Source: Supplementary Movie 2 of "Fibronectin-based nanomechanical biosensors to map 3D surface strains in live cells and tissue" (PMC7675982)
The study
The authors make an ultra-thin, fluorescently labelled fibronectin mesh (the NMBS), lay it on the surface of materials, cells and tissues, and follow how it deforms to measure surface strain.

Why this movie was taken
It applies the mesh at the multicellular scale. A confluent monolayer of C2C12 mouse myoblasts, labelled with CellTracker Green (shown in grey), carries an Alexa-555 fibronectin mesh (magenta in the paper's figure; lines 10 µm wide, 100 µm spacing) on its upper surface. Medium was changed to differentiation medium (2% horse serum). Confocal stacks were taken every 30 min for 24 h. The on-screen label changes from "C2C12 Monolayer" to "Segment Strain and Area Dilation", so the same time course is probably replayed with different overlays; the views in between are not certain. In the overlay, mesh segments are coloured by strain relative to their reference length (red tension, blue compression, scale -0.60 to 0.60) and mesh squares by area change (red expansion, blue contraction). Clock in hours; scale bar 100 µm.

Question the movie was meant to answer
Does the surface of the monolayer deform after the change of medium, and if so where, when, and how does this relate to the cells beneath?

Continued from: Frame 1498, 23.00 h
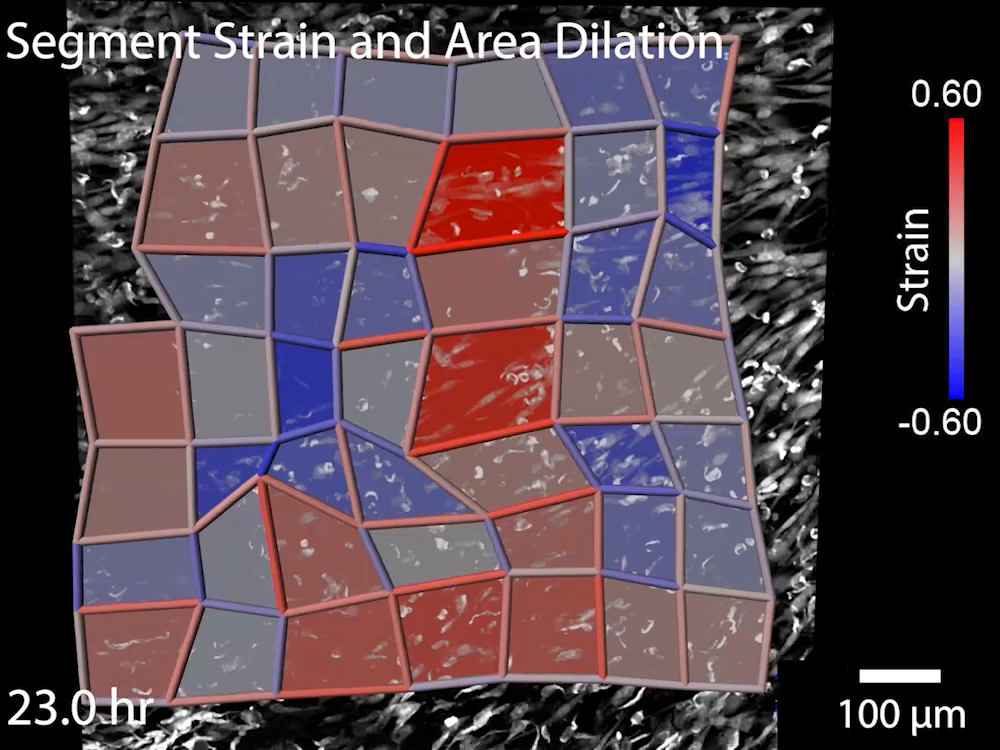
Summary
C2C12 myoblasts form a crowded, aligned contractile sheet. They probably deform the fibronectin on its surface through integrin attachments when pulling, migration or cell loss is uneven. By the movie's clock, the sheet starts at 0 h as plump, closely packed cells. Near the centre, one segment shortens by 0.5–1 h while its steep neighbour lengthens, most sharply between 1.5 and 2.5 h, as cells part beneath. By 4.5 h a column left of centre has contracted, and by 7.5 h curled, bright cells are scattered through the culture. Dark spaces open in the upper centre by 2.5 h and below it from about 7 h, widening to the end as the survivors become slim spindles. The longest central segment is stretched by a quarter at 2.5 h, shortened by a quarter at 5.5 h, stretched again by 9 h, almost on hold to 15.5 h, and about 50% extended by 21 h. By 23 h, strongly expanded central patches lie among contracted groups, although the total mapped area is within about 1% of its start. Some right-flank patches reverse from expansion to slight contraction. No clear myotubes appear.

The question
The movie answers this partly. Where and when the surface deforms is clear: the map is neutral at clock 0.0 h (12.84 h frame) and strongly patterned at 23.0 h (23.00 h frame). The spread of area change is nearly complete by about 5 h, but the layout goes on rearranging and resembles the final one only after about 8–12 h. The relation to the cells is real but partial. Across the mapped patches, those that expanded tend to have more dark space late on, and most contracted patches left of the centre hold crowded cells; long segments follow spindles (18.29 h and 17.09 h frames). However, the steep stretched segment crosses the spindles, the largest gap underlies a patch that expanded only modestly, and the most contracted central patch is itself sparse. Without a growth-medium control or force measurement, neither the medium change nor contraction can be named as cause.

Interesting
First, stretch and loss of cell cover advance together. The upper central patch roughly doubled its dark space by 2.5 h as its steep side stretched; below, dark space grew from a fifth of the patch at 5 h to three fifths near the end while its upper edge lengthened. The timing is clear at these two places, but it does not show which drives which. Cadherin imaging and local laser cuts, with and without myosin inhibition, could test it.

Second, stretch came in bouts, and some regions reversed. Cells may repeatedly remodel attachments, or fibronectin may slip or break; one late crossing moved while nearby cells barely did, and some segments counted as strained were no longer intact. The bouts are clear at one segment, their mechanism is not. Imaging integrin adhesions, cell tracks and fibronectin together would separate these.

Third, curled, bright cells accumulate across expanded and contracted patches alike, and beyond the map. This suggests culture-wide death or detachment that does not itself set the strain pattern; in other work a fraction of C2C12 cells die early in differentiation medium [PMC7206035]. The distribution is clear, their identity uncertain. Live caspase and membrane-integrity markers, a growth-medium control and caspase inhibition would test whether they are dying and whether their loss alters strain.

